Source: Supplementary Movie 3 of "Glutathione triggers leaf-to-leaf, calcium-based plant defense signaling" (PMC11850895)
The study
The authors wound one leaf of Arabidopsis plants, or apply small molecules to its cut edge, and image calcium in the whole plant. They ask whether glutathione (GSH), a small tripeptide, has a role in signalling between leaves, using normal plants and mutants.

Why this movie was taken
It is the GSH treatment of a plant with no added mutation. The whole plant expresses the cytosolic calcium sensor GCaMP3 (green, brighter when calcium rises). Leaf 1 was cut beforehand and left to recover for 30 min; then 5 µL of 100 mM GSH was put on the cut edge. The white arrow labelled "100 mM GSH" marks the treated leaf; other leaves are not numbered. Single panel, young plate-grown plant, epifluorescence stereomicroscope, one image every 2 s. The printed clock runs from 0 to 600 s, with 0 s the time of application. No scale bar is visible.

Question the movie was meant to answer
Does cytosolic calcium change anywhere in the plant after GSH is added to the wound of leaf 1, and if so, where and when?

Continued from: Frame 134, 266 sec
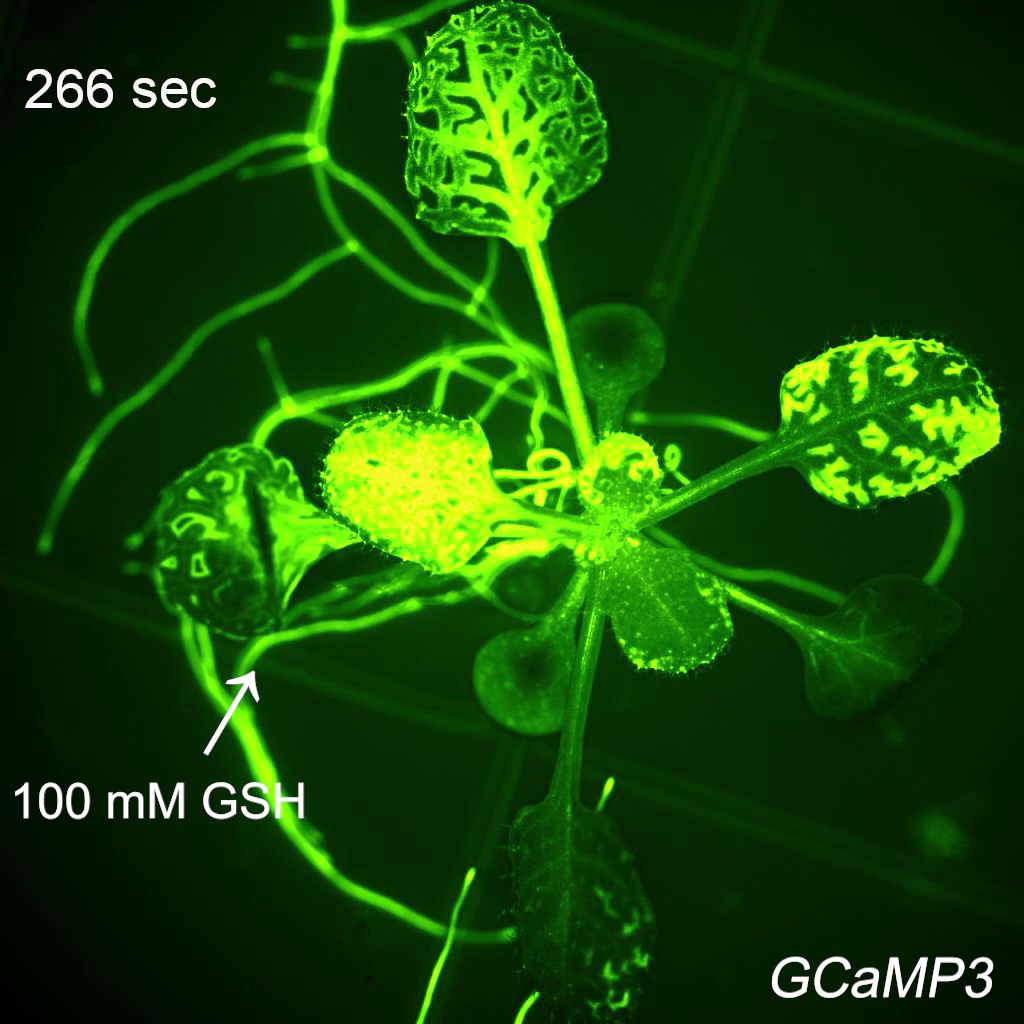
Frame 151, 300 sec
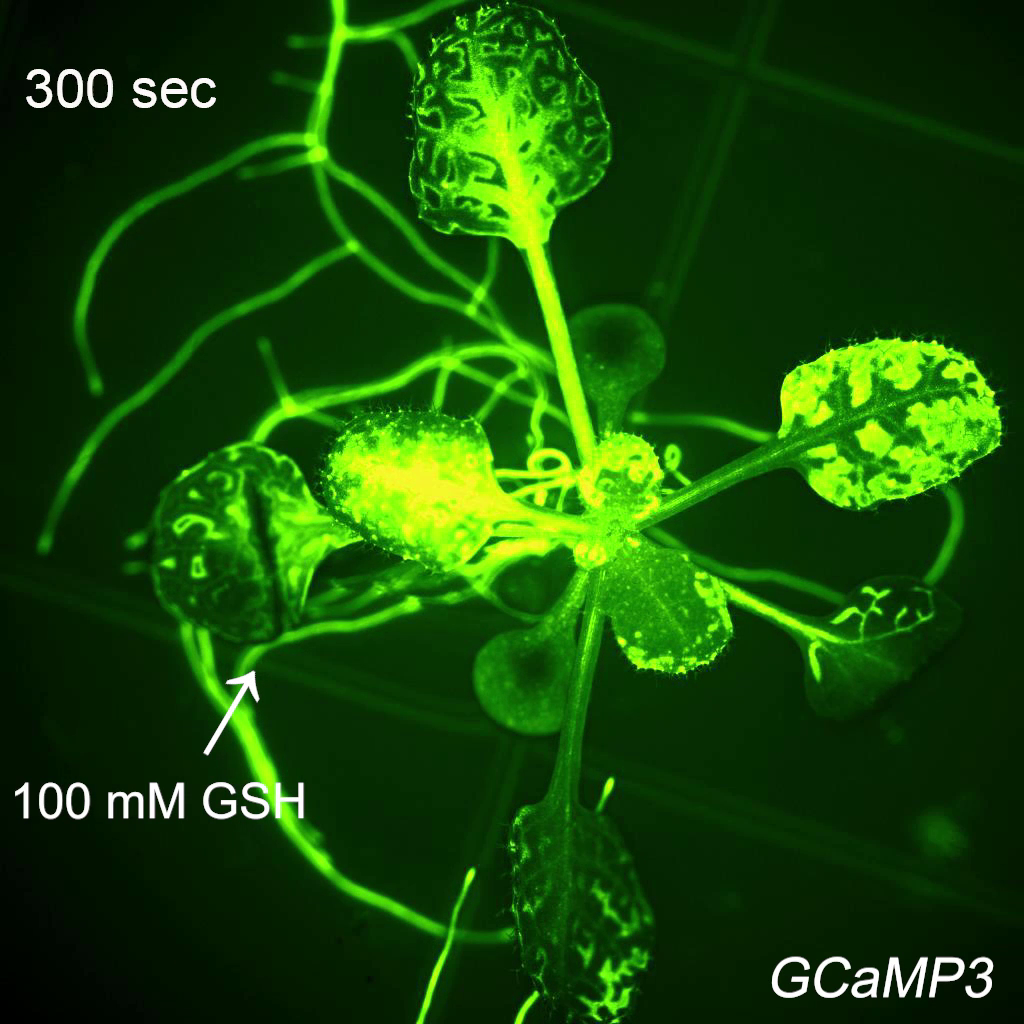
The calcium response now spreads into the blade of the rounded leaf, the last expanded blade to respond, leaving only the cotyledons near baseline. GCaMP3 brightens in short, separate vein segments, clear by about 272-278 s and almost all in one half of its blade, with one more near the leaf base; by 300 s they lengthen and branch. Its petiole strand lit first, on the stem side some 30 s before these segments, and the bright stretch has since extended to the blade. Margin-first onset is therefore not universal: here vein cells answer along the route of entry, by relay or as trigger flows past them. The one-sidedness probably reflects uneven supply through particular vascular strands.

In the third leaf, islands fill whole areoles while the midrib and larger side veins stay dark, so the trigger is probably unloading from minor veins into mesophyll. The fourth leaf gains islands at both margins, and the half-grown leaf's separate spots join into a bright rim.

The overlapping blade now recovers from its edge inward, staying high around its midrib, and the second leaf likewise keeps calcium highest in its midrib, base and petiole. Early-reached margins apparently clear calcium first, while later-reached tissue near the main veins remains active. Leaf 1 continues to decline.

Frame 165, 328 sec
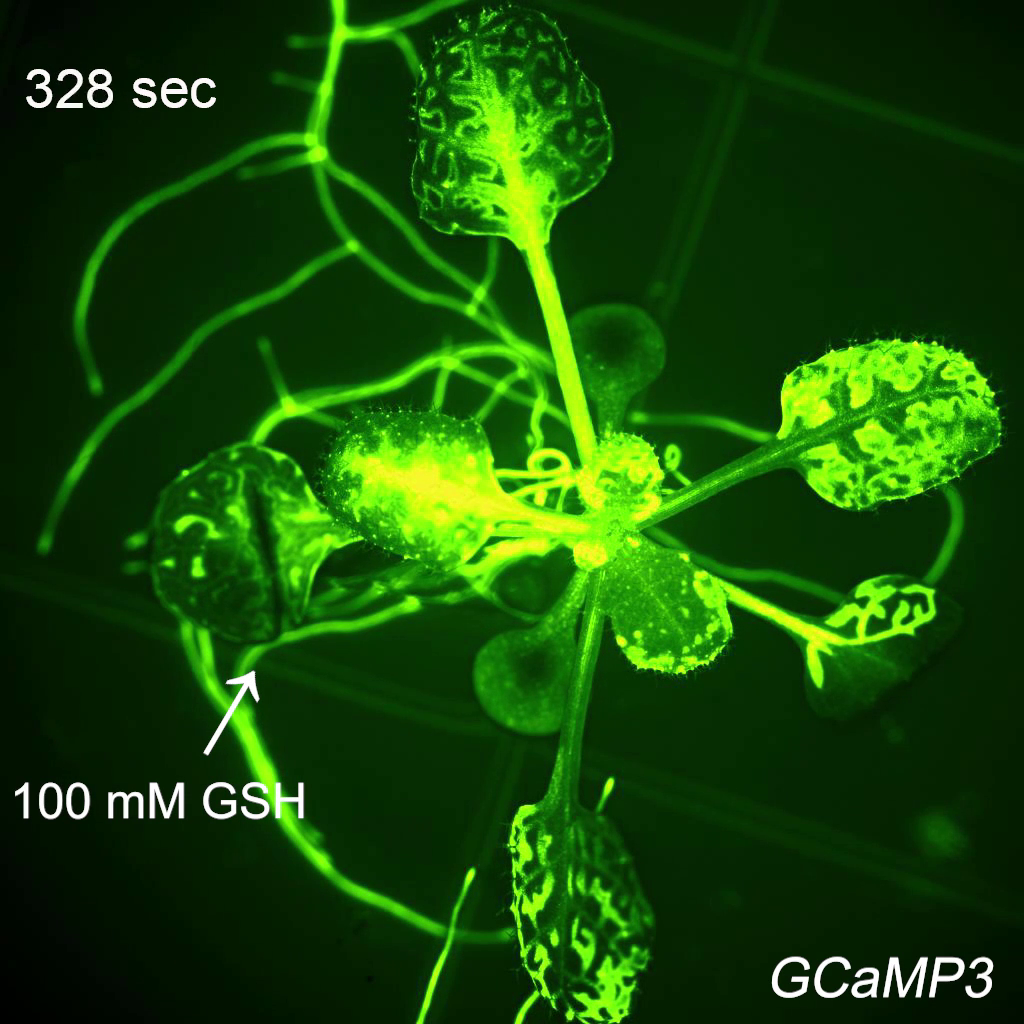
The calcium response is still building in the last-recruited leaves while the third leaf starts to recover. In the rounded leaf, GCaMP3 segments widen and join into vein loops, and the petiole and midrib brighten with them. Apart from the segment near its base, the other half stays dark, so calcium is not spreading freely across the midrib. Separate vascular supply to the two halves probably explains this better than a relay alone. The fourth leaf's islands brighten steadily and merge, most strongly along its basal margin, and by 328 s a first faint glow reaches the petiole edge just below that margin. The half-grown leaf keeps its signal almost entirely at the rim, with a few isolated inner spots.

In the third leaf, the filled islands hollow out, leaving bright rims while the midrib stays dark. The rims are probably cells recruited last, so each patch behaves like a local pulse that moves outward as pumps and channel desensitization restore its centre. The second leaf's similar outlines may be remnants of the same process.

The overlapping blade and the second leaf keep contracting their high calcium toward the midrib and base. The cotyledons remain silent.

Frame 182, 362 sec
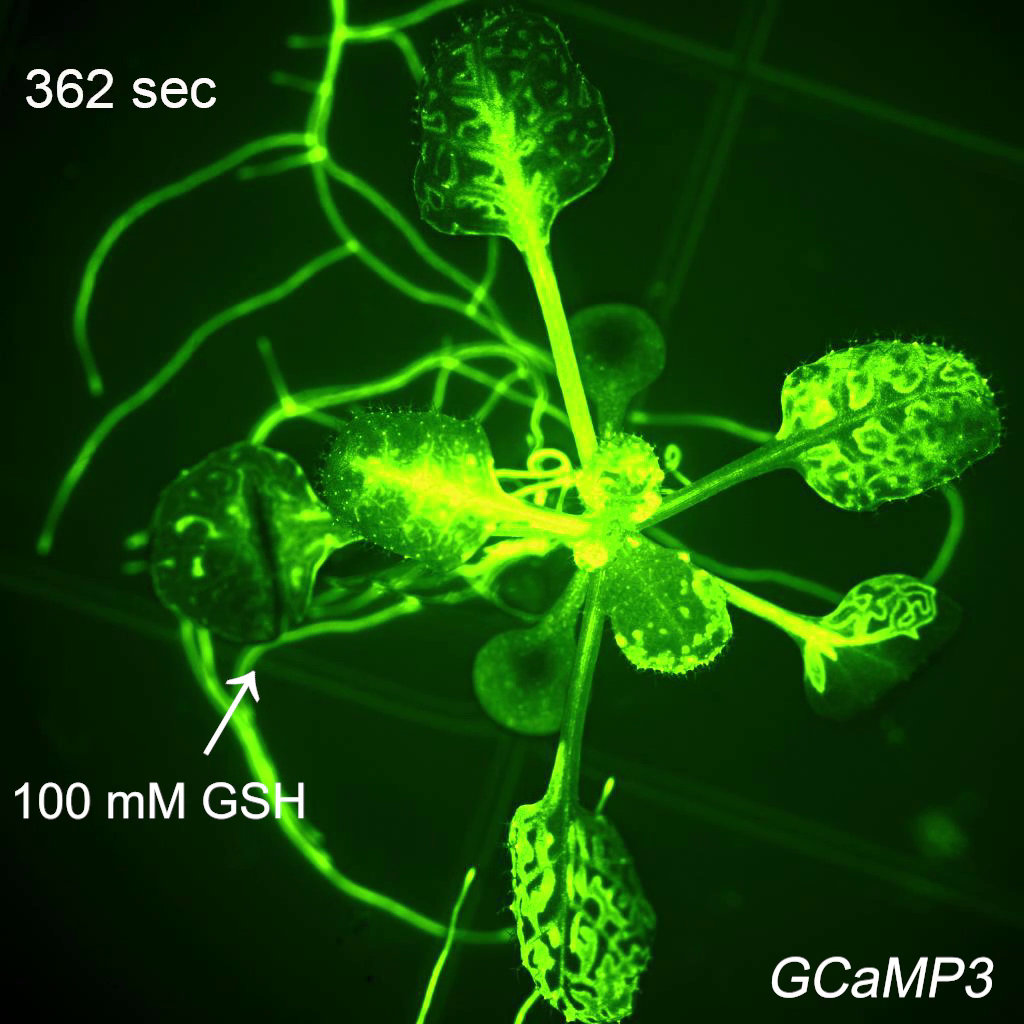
The plant is now mostly recovering from its calcium response, while the fourth leaf still builds. In that leaf, GCaMP3 islands merge into broad patches in the half with the strong basal margin and into a network in the other. The petiole edge below the stronger half lights up along its length within about 15 s, and from about 340 s the signal extends a short way toward the stem. It follows its blade, suggesting local relay or late delivery along the strand on that side.

The rounded leaf now repeats the third leaf's hollowing: solid segments become paired outlines, and even the one near its base darkens inside. This supports brief pulses spreading outward from minor veins. In the second leaf, however, older outlines fade almost in place, so the spread probably stalls as the trigger dilutes, rather than sustaining itself like a regenerative wave. The half-grown leaf's bright rim is at its peak.

High calcium narrows further onto the midrib in the overlapping blade and the second leaf, whose petiole stays high. The cotyledons and most of the rounded leaf's other half remain silent.

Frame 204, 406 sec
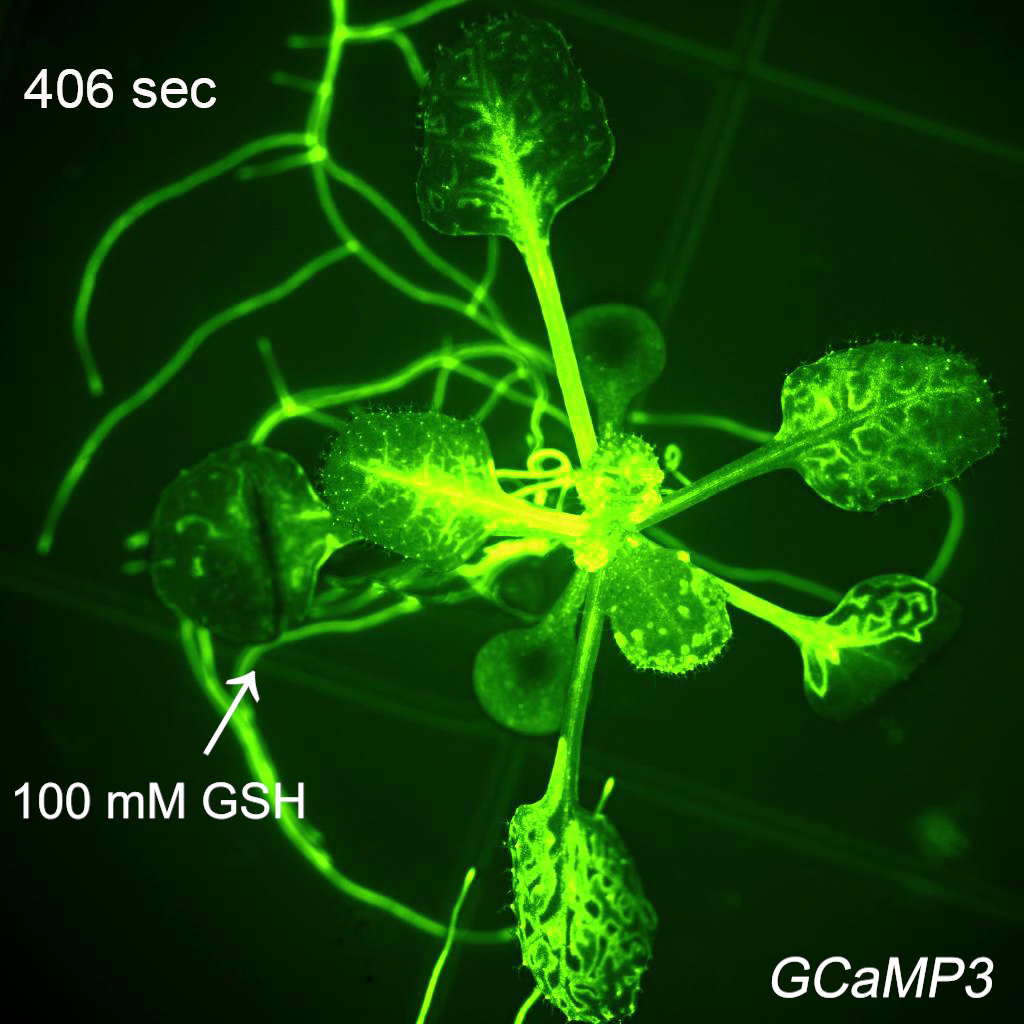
The plant has passed the peak of its calcium response, and even the fourth leaf is now starting to recover. Its bright patches open into GCaMP3 outlines and the strong basal margin weakens, while tissue along the midrib and the petiole edge stays high. That petiole signal creeps only slightly farther toward the stem in 44 s, so it looks like local spread or late unloading rather than a fast wave leaving the blade.

The rounded leaf shows the outward pulse best: its loops enlarge, neighbouring outlines meet and thicken, and the interiors darken. The cells inside have probably restored low calcium and may be briefly refractory, with desensitized channels. Its other half stays mostly dark.

The third leaf's outlines fade faster toward the tip than the base. In the overlapping blade, the glow beside the midrib recedes, exposing a fine vein network, probably because calcium or residual trigger lingers near veins. The half-grown young leaf's rim breaks up into compact spots that barely spread, while the tiny apical leaf dims more evenly. The cotyledons remain silent.

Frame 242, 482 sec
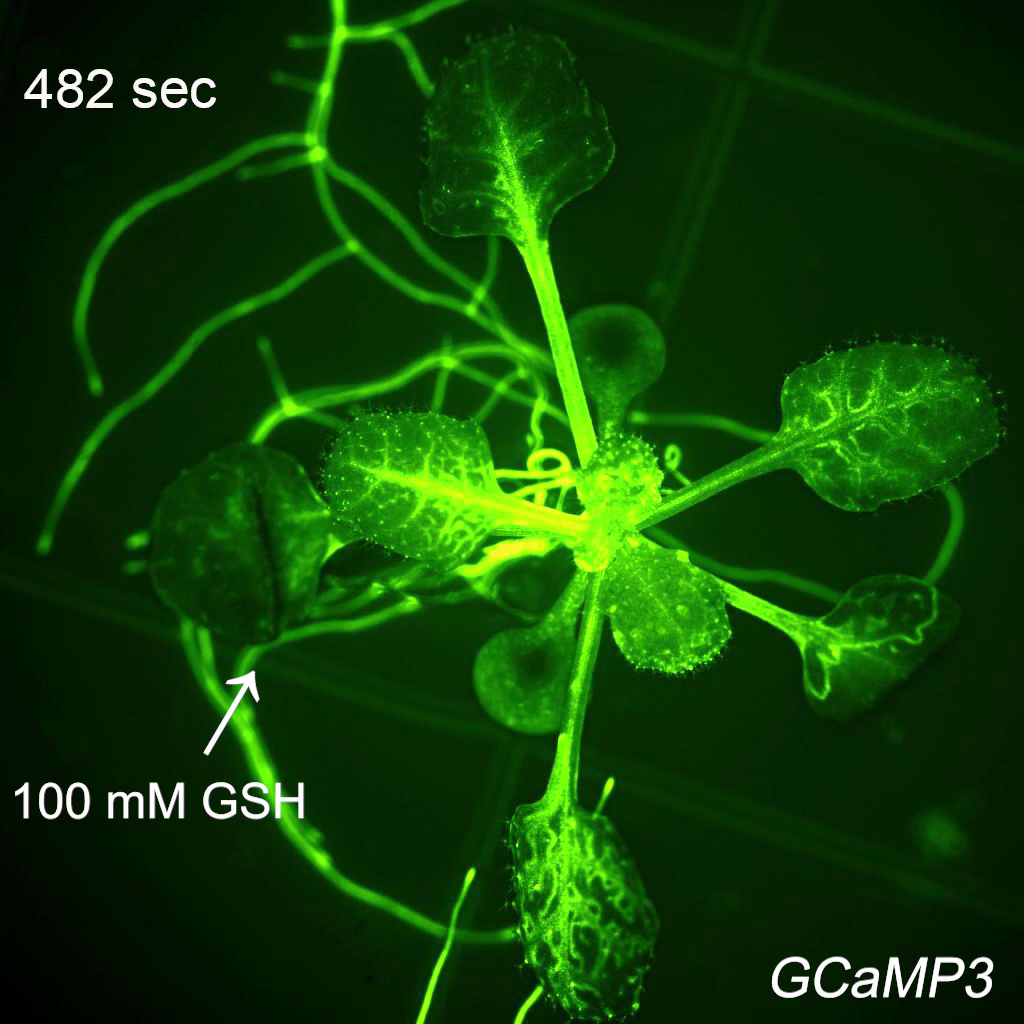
The plant is now clearing calcium from nearly all its blades, and signal persists longest beside the main veins. Leaf 1 has lost its last bright spots and is close to baseline despite being the source, so its cells probably pumped calcium out while their channels desensitized, or the GSH dispersed. In the third leaf, GCaMP3 outlines fade toward the margin and tip, leaving thin arcs along the inner edges of the old patches, where they face the midrib and larger side veins. These arcs dim to a low near 460 s without returning to baseline, so the cells where the outward pulses stalled stay partly active. The second leaf's signal keeps narrowing onto its midrib as its petiole stays high.

The rounded leaf loses its inner loops, leaving a thin outer contour that advances little and never invades the dark half. Such fading fits a pulse that dies as its trigger dilutes rather than a self-renewing wave. The fourth leaf's outlines thin too, but its petiole gains faint spots nearer the stem, ahead of the nearly stalled edge signal, suggesting separate unloading from the strand rather than a continuous front. The half-grown leaf's marginal spots fade, and the cotyledons remain silent.

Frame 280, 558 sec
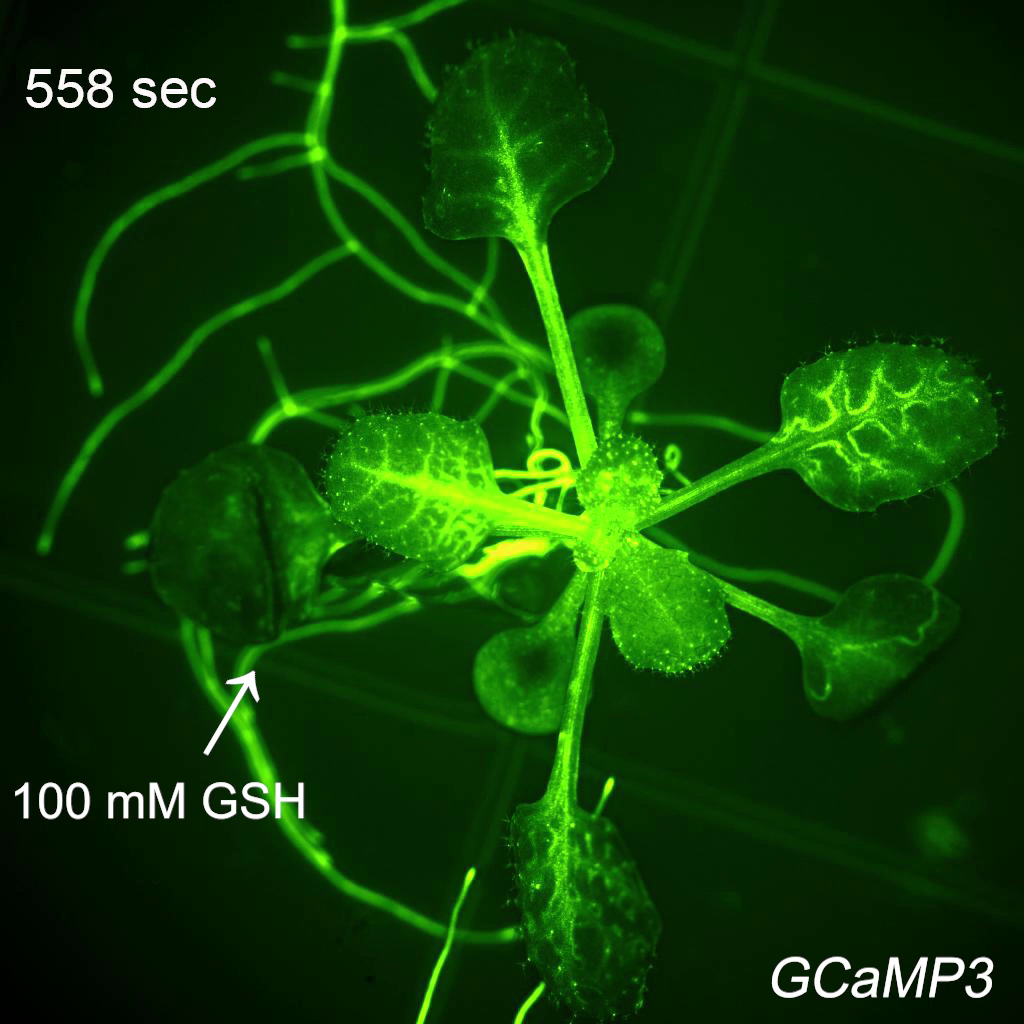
The third leaf is starting a second calcium rise while the rest of the plant recovers. Its margin and tip outlines have faded, yet GCaMP3 strengthens again in the arcs that border the old patches on both sides of the midrib and basal side veins, building from about 470-490 s into thick lines that regain roughly their first-pulse brightness by 558 s. Most of this tissue had already lit during the first pulse and then only partly dimmed, so this is mainly a renewed rise at the inner limit of that pulse rather than cells firing for the first time. Because leaf 1 is already at baseline, it probably runs on trigger already in the xylem or cell walls, escaping slowly from the large veins and acting where channels have recovered; incomplete calcium clearance is another possibility.

The rounded leaf's contour fades almost in place and its petiole dims, supporting a pulse that dies out. The fourth leaf's outlines shrink to faint remnants, and its petiole spots do not advance. High calcium in the overlapping blade and second leaf slowly subsides around their midribs. The cotyledons remain silent.

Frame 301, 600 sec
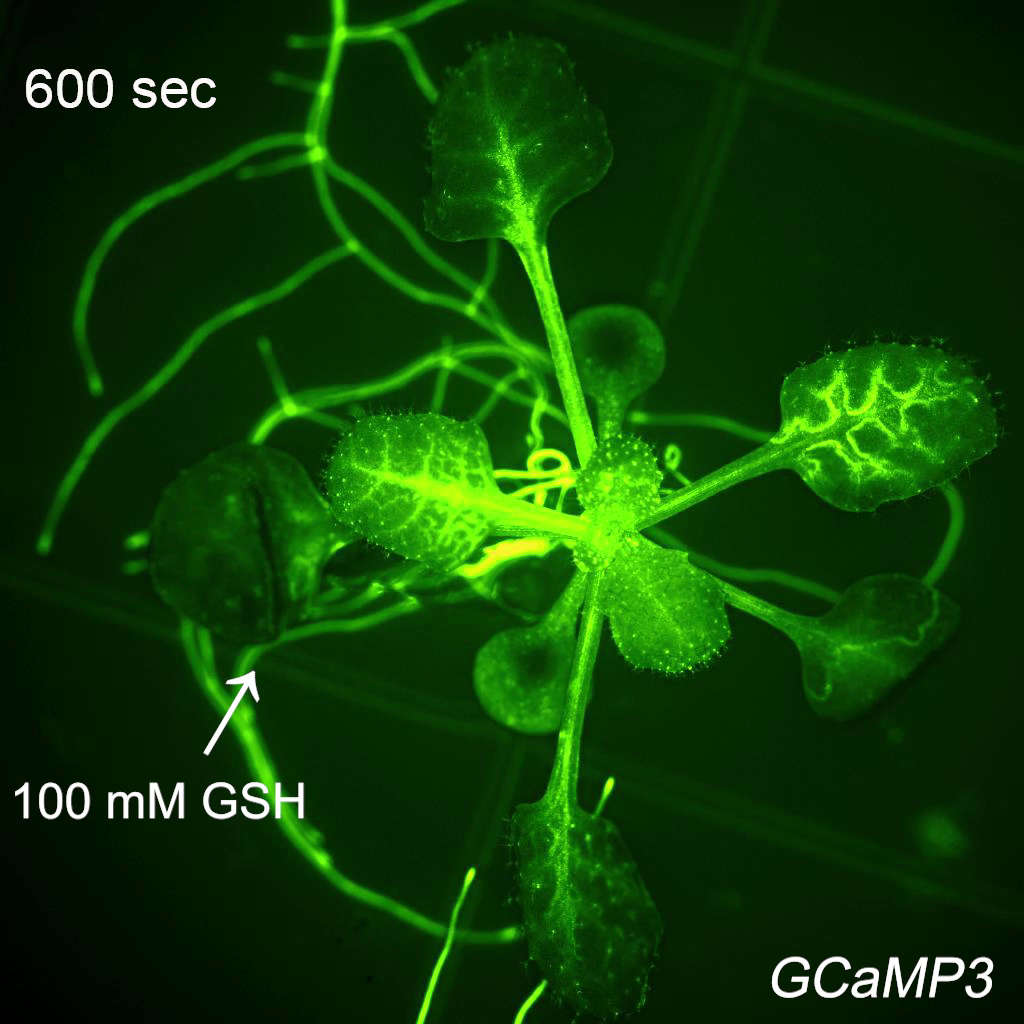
The plant ends the recording with most leaves recovering but calcium still rising in the third leaf, about 550 s after the drop touched the wound. There, the GCaMP3 arcs flanking the midrib and side veins thicken past their first-pulse brightness and sharpen around patches nearer the tip, while its petiole barely changes. The rise stays in a band between the large veins and the old patches, whose interiors remain dark, so those interiors may still be refractory or no longer reached. Leftover trigger slowly escaping from main strands would fit, as would short-range relay between neighbouring cells.

Elsewhere, the rounded leaf's contour and the fourth leaf's remnants fade in place, and the overlapping blade and second leaf subside around still-active midribs. Leaf 1 stays near baseline and the cotyledons stay silent.

The movie therefore shows calcium rising first in leaf 1, then in the young and other expanded leaves at staggered times. It cannot show whether GSH itself travelled, whether GLRs are required, or whether a control drop would do the same.

